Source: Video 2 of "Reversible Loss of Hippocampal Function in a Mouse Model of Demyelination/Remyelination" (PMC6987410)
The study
The authors image neurons in the hippocampus of living mice through an implanted glass-bottomed cannula, in weekly sessions before, during and after a diet containing cuprizone, a copper chelator that damages oligodendrocytes and causes loss of myelin. They ask how neuronal activity relates to demyelination and remyelination.

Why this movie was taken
It is a baseline recording from the dentate gyrus (DG) of mouse 1, a male, before cuprizone. The mouse is a Thy1-jRGECO1a line 8.31 transgenic, lightly anaesthetised, with no stimulus given. The red calcium indicator jRGECO1a (shown in grey, brighter when calcium rises) is expressed mostly in projection neurons, including DG granule cells; its signal is expected to be much weaker in the nucleus than in the cytosol. Single panel, two-photon imaging with 1100 nm excitation, acquired at 30 Hz, with pairs of frames averaged for analysis. The printed clock runs from 0.20 to 199.47 s. No scale bar; which DG blade is shown is not stated.

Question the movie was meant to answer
What does spontaneous calcium activity look like in DG neurons before the diet change?

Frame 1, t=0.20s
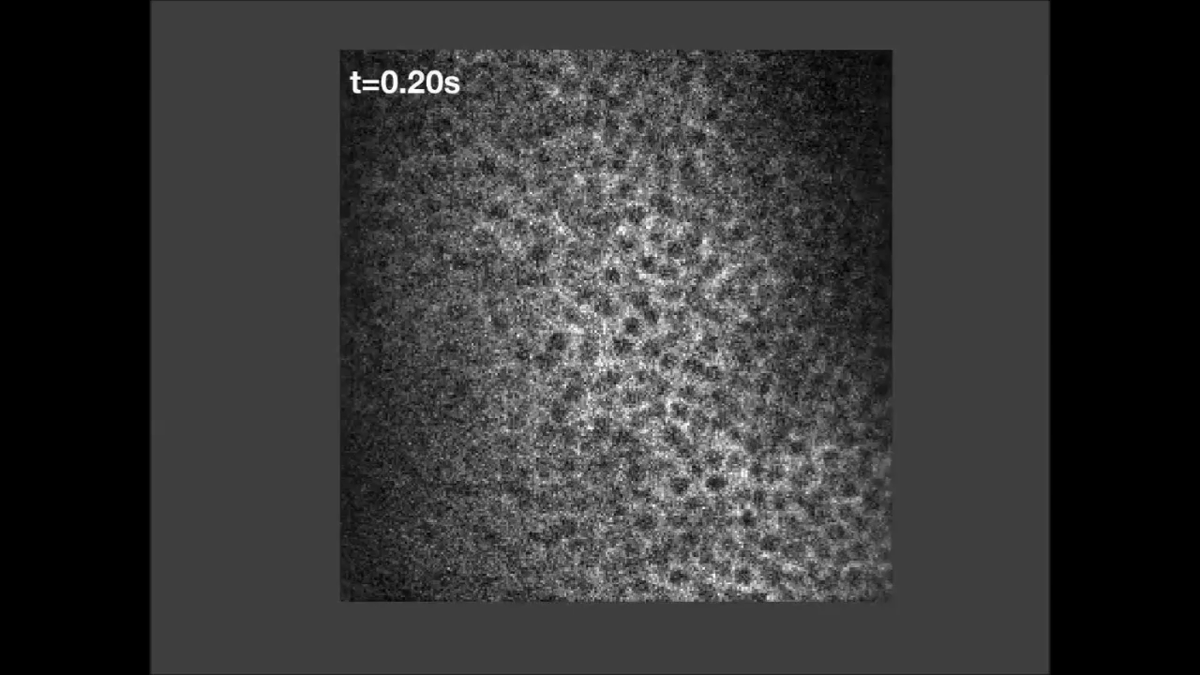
The dentate granule cell layer is at rest here, its neurons holding low baseline calcium with no soma clearly standing out as active. The granule cells are packed almost wall to wall: each dark disc is probably a nucleus, where jRGECO1a is scarce, and the thin surrounding cytosol merges with that of its neighbours into a honeycomb. Some discs could instead be whole cells lacking the indicator. The mesh is clearest in a broad band and fades on both sides, either because the curved layer leaves the focal plane or because light collection falls off.

From other work, granule cells receive entorhinal input through the perforant path and excite CA3 through mossy fibres. Their hyperpolarised resting potential and strong local inhibition keep most of them silent, which is thought to help separate similar memories. When a cell does fire, calcium enters through voltage-gated channels and jRGECO1a brightens within tens of milliseconds, then dims over hundreds of milliseconds or longer.

With no stimulus and light anaesthesia, the recording probes spontaneous firing: which cells fire, how often, and whether together. This gives the mouse's own reference before cuprizone injures its oligodendrocytes. One noisy frame cannot exclude weak activity; transients must be judged against this resting level.

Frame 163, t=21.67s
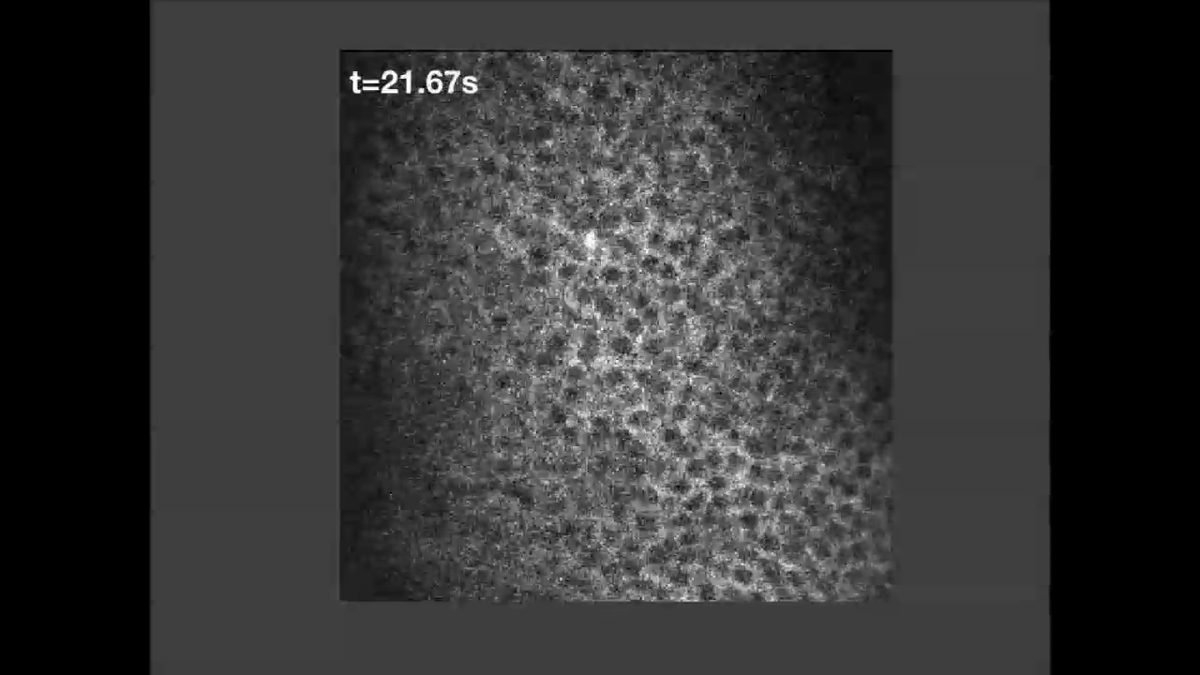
Scattered granule cells are now active in brief turns, sometimes two or three at once, while most of the layer stays at rest. A patch cupped against a nucleus flares at about 2 s. At 8.5 s cytosol brightens around a nucleus deep in the band, and from 8.9 s a cell near one dim flank lights up as a ring around a dark centre, peaking at about 9.7 s and merging back into the mesh by 11.7 s. The ring is cytosolic jRGECO1a brightening around a nucleus, which supports reading the dark discs as nuclei. It stays above half its peak for over a second. In mouse cortex jRGECO1a halves about 0.4 s after activity ends (PMC4846379), so repeated spikes are likelier than one.

A site at the field's edge flares at 13.3 s, and a compact spot and a strand several cells apart brighten together at 17.3 s. By 21.27 s another compact spot, at baseline 0.4 s earlier, shines in mid-band and is still bright at 21.67 s. It has no dark centre, so it may be a cell cut off its nucleus or a neurite.

Resting somata surround most of these sites, which fits strong inhibition, though anaesthesia may add to the quiet.

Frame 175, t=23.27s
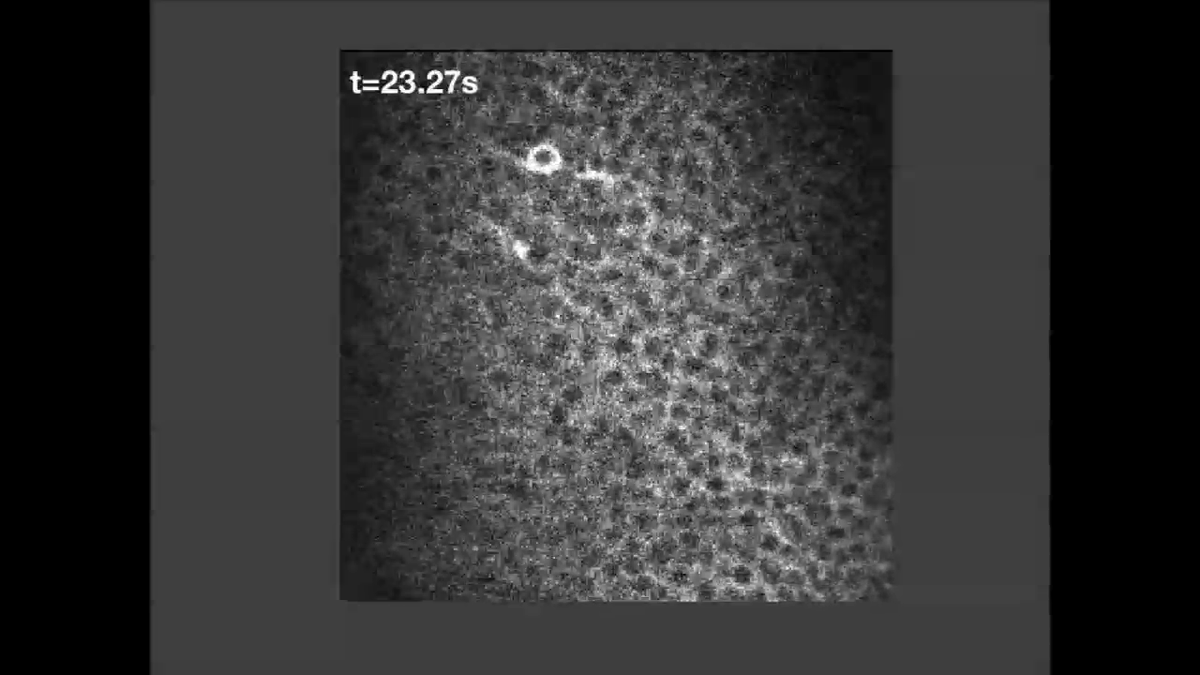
A granule cell has fired strongly for the second time, and two nearby structures rise with it. The earlier spot in mid-band fades into the mesh by 22.47 s, a short transient. By 22.87 s a soma near the dim flank shines as a full cytosolic ring around a dark nucleus, brighter still at 23.27 s. It is the same cell that formed the ring at about 9.7 s, so this cell is being driven repeatedly or is unusually excitable while its neighbours stay silent. One spike should peak sooner, so this is probably another burst.

A faint process leaves the ring toward the dim flank, perhaps its dendrite. A brighter strand lies on the opposite side, and a separate spot with a tail is still brightening nearby. The strand stayed at baseline when the ring lit up just as clearly at 9.7 s, so it more likely belongs to a second cell than to this one, unless the focal plane has shifted slightly. The spot is probably another cell. Shared input could explain the timing, but so could chance. The surrounding somata stay at baseline, as expected if inhibition keeps recruitment local.

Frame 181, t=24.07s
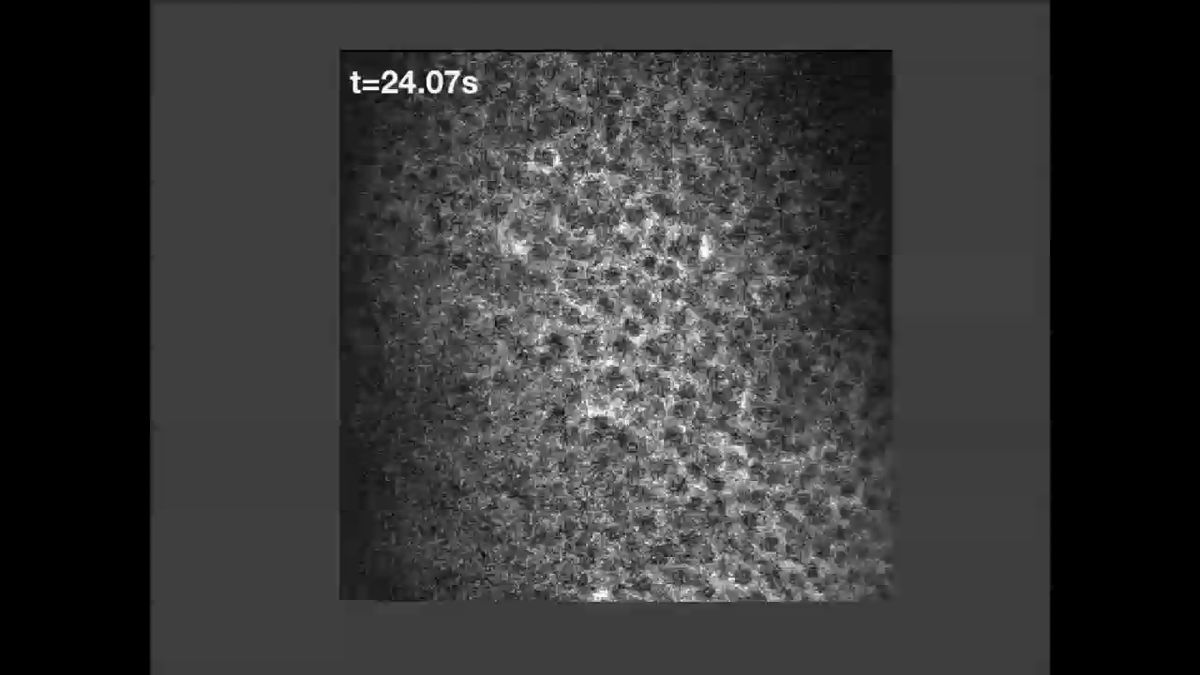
The granule cell that fired is clearing its calcium as other sites become active elsewhere in the layer, so activity is staggered across scattered cells. Its cytosolic ring is already dimmer at 23.67 s and only a faint remnant at 24.07 s. Influx has probably stopped, leaving pumps, exchangers and buffers to lower calcium, with jRGECO1a's own unbinding adding to the delay. The strand beside it fades in parallel, but it was silent during this cell's earlier firing, so a second cell active at the same time remains the likelier source. The spot with the tail is at its brightest at 23.67 s, after the ring has begun to fall, then weakens; this later course also favours a separate cell.

Across the band, a compact site appears at 23.67 s and strengthens by 24.07 s, while a weaker, elongated patch deeper in mid-band and a site at the field's edge are both faint at 23.67 s and clearer at 24.07 s. These sites are far apart with quiet somata between them, which argues against cell-to-cell spread; loosely timed shared input or chance could explain the cluster.

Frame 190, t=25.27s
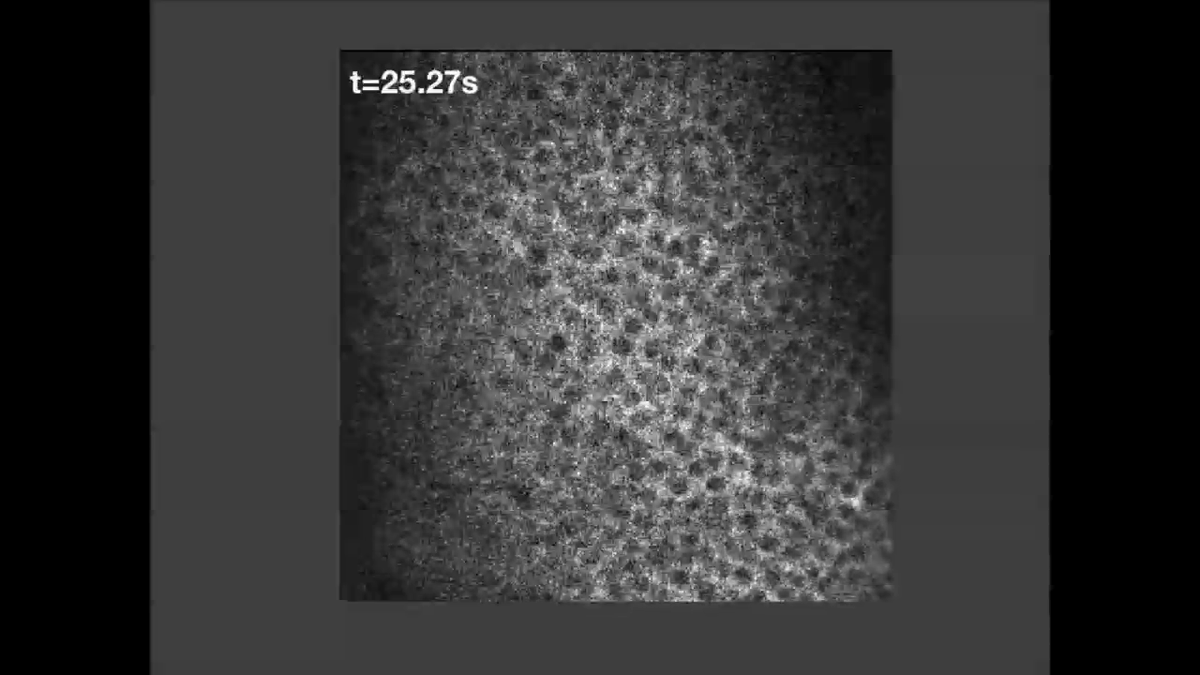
Most recently active sites in the granule cell layer are losing calcium, while one new site begins to rise. The compact site across the band has passed its peak: it is narrower and dimmer at 24.47 s, weaker still at 24.87 s, and nearly level with the mesh by 25.27 s. A decline of about a second fits a brief burst followed by extrusion and buffering, slowed by calcium leaving jRGECO1a; continued firing should have held it up.

The spot with the tail has also largely faded. The deeper mid-band patch is gone by 24.47 s; having been visible at both 23.67 and 24.07 s, it was probably a small, short transient. The site at the field's edge persists through 24.87 s, which supports real activity there and perhaps a second spike.

In the far part of the band, a small spot that is barely above the mesh at 24.87 s is clear by 25.27 s, so calcium is now climbing in another cell or neurite there. With no wider wave following, the cluster looks like a few separate, brief activations that stayed local.

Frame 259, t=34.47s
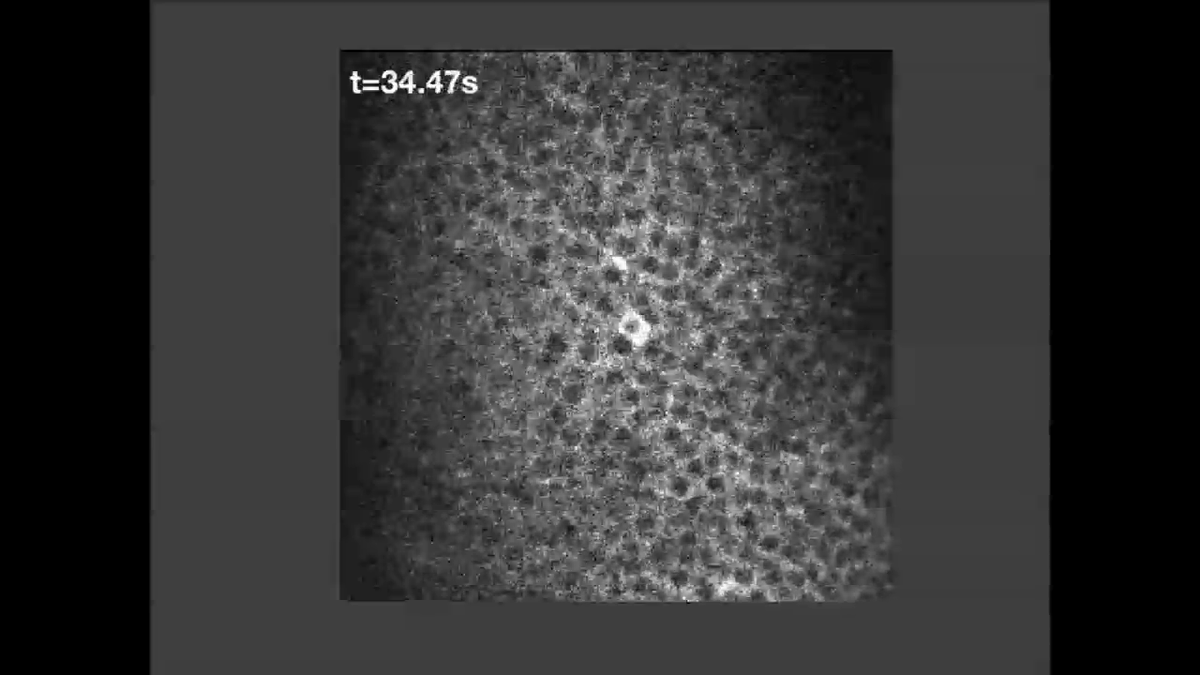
Individual granule cells keep taking brief turns at firing, with the layer returning to rest between them. The spot in the far part of the band grows into the strongest transient so far, peaking at 26.07 s as a bright patch cupped against a nucleus and fading by 27.27 s. It stays above half its peak for more than a second, which suggests a burst. A ring then appears at 27.67 s in the dim margin beyond the band, so cells in the poorly lit flank are active too. At 28.47 s a soma deep in the band shows a full cytosolic ring, and only a trace remains by 30.07 s. Compact sites on opposite sides of the band flare at 31.27 and 31.67 s and are gone by 32.87 s.

From 33.67 s calcium rises at one edge of a mid-band soma and builds over 0.8 s into an intense ring at 34.47 s, probably during a burst. An elongated spot a cell or two away, absent at 34.07 s, could be its neurite or another cell; a site at the field's edge that was active at 13.3 s also brightens. Immediate neighbours of the rings stay near baseline, so strong firing in one cell does not visibly recruit the cells packed against it.

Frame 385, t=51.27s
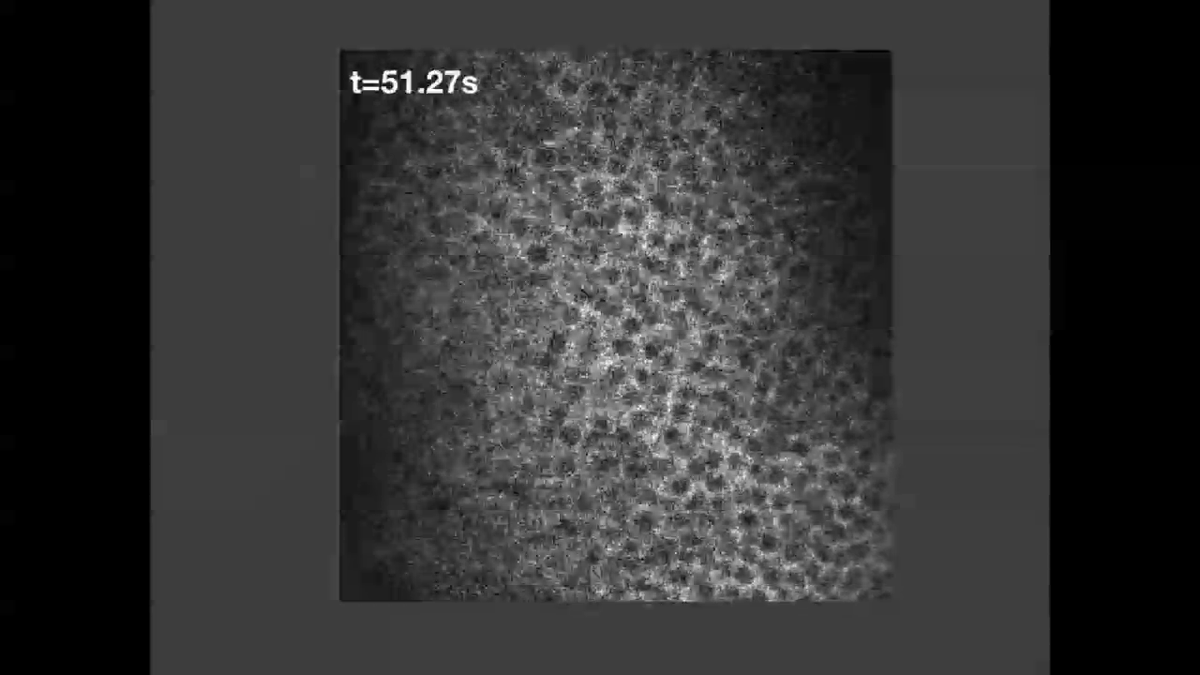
The granule cell layer quietens after this burst, but a few cells still fire before a true lull. The mid-band soma is held up for about a second: its ring is still bright at 35.27 s, reduced to one side by 35.67 s, and level with its neighbours by 36.47 s. Influx probably continued for several hundred milliseconds before clearance won. The elongated spot fades earlier, by 35.27 s, so it is either a fast-clearing neurite or a separate cell. At 35.27 s a compact site on the other side of the band flares and is gone by 36.07 s, and the site at the field's edge fades over the same period.

A small spot stands alone at 38.87 s. At 48.87 s the deep soma that ringed at 28.47 s brightens again around its nucleus, weaker than before, and fades by 50 s, so that cell has probably fired a second time. Otherwise the mesh stays level to 51.27 s. Entorhinal drive may be low while inhibition holds most cells below threshold. The strong burst leaves no visible lasting calcium load.

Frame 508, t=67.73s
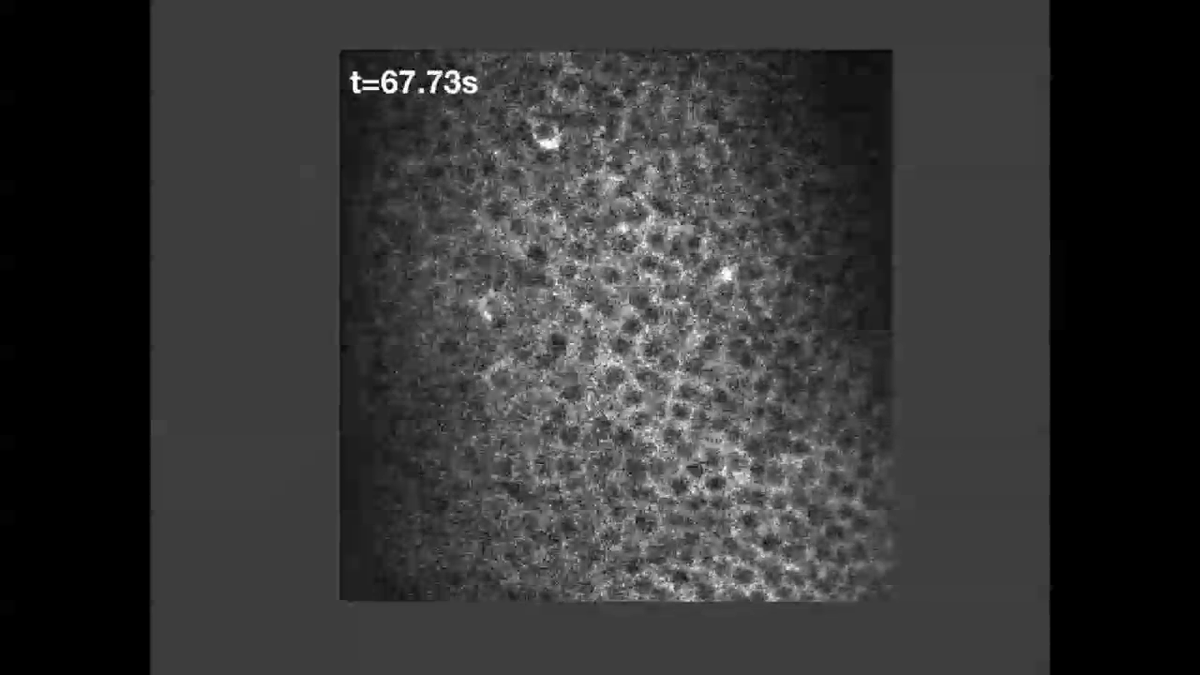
The granule cell layer ends a quiet stretch, broken only by weak events, with three scattered sites active together. Between 51.27 and 66.93 s two faint transients appear: a dim ring on one flank at 58.53 s, and a patch near a far corner of the field from 64.13 to 64.93 s. Firing was therefore rare but not absent, and no soma was strongly active.

At 67.33 s one soma shows a ring of cytosolic calcium around its dark nucleus, much brighter at one pole, and a compact site shines across the band; neither was up 0.4 s earlier. The bright pole may hold more cytosol, perhaps where a dendrite or axon emerges. On the dim flank a third cell is only beginning to brighten and has a partial ring by 67.73 s, so it lags the other two.

The three lie many cells apart with resting somata between them, so spread between neighbours is unlikely. As around 24 s, activity is bunched in time but scattered in space; a brief shared input reaching a few excitable cells could do this, as could chance.

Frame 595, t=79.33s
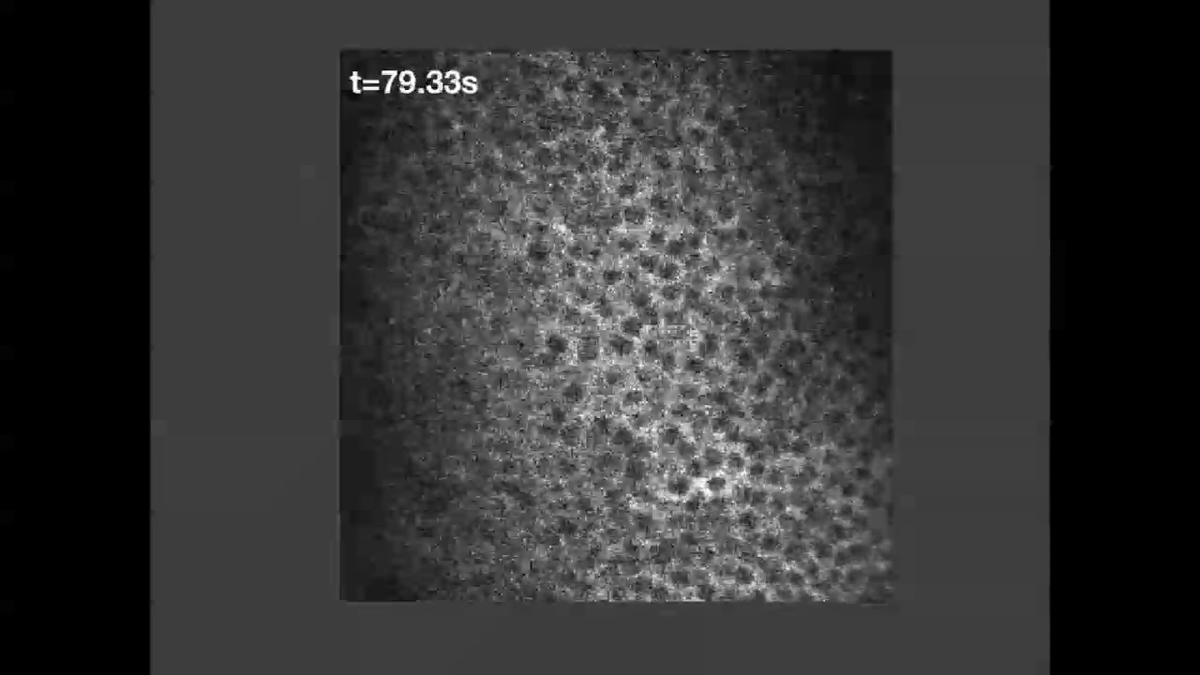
Granule cells keep firing in turn at scattered sites, and one of them fires more than once. The flank cell at 67.73 s grows into a full ring at 68.13 s, and as the first soma fades a fourth site lights up in mid-band at 68.53 s. All are level with the mesh by 69.73 s, so the cluster lasted about two seconds. A different soma shows a cytosolic ring at 71.73 s and is largely dark by 72.53 s, when two other cells form faint rings; a partial ring follows at 74.13 s.

The mid-band site of 68.53 s then reactivates. It brightens at 74.93–75.33 s, falls most of the way by 76.13 s, and rises again to a larger, filled patch at 76.93 s before fading after 77.73 s. This is two separate bouts, the second starting before calcium had fully cleared, so the cell probably fired a short burst and then a stronger one. With no dark centre, it is probably a soma cut off its nucleus.

At 79.33 s cytosol brightens around a nucleus deep in the band, the same cell seen at 8.5 s, with a weaker part beside an adjacent nucleus.

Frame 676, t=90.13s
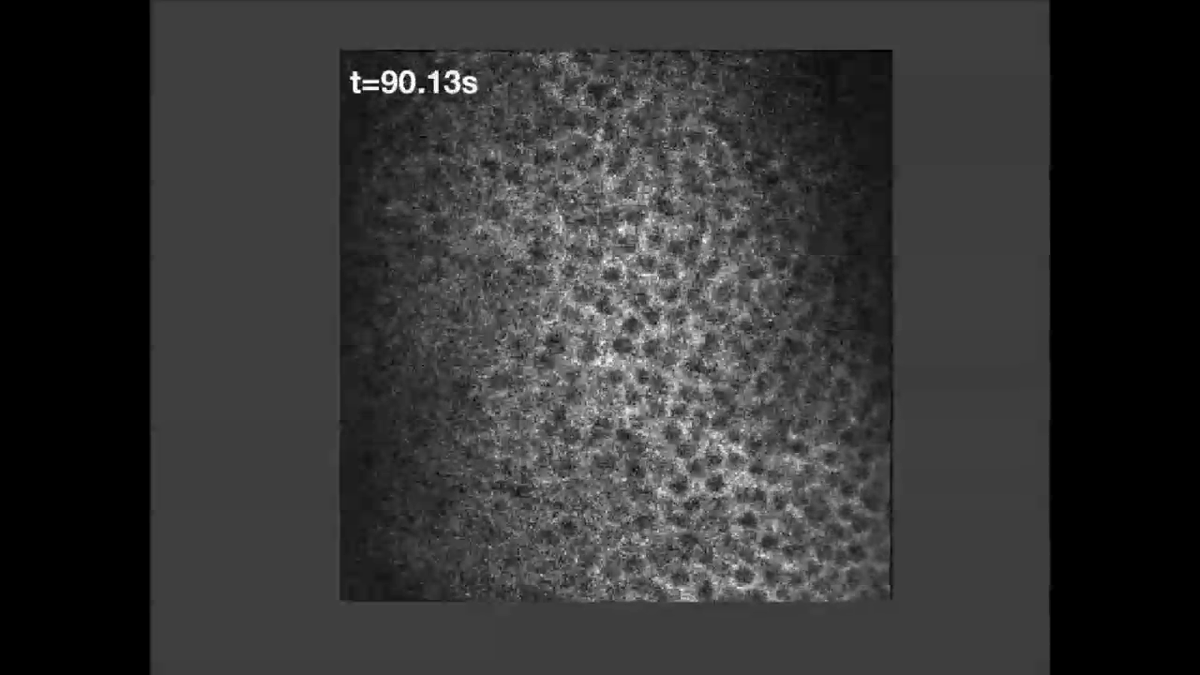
Granule cells fire in a dense run across the layer, then fall quiet again. The deep brightening at 79.33 s fades within a second. By 80.13 s a mid-band soma, faint 0.4 s earlier, forms one of the most intense rings so far, thickest at one pole, and stays above half its peak until 81.33 s; this is probably a prolonged burst. As it dims, a soma nearer the field's upper edge shows a bright crescent at 81.73 s, and a strand-like site deeper in the band glows from 82.13 to 82.93 s.

Cells active earlier now return. The mid-band patch of 75–77 s is bright again at 82.93 s beside a separate new site, and the soma that ringed at 67.33 s lights up once more at 84.13 s. A spot with short projections, perhaps proximal neurites, then peaks at 84.93 s near one flank. The order follows no continuous path, so scattered cells reaching threshold under loosely shared input, some of them repeatedly, is likelier than a travelling wave.

A partial ring appears at 86.93 s. None stands out at 88.53 or 90.13 s, so calcium has been cleared without wider recruitment.

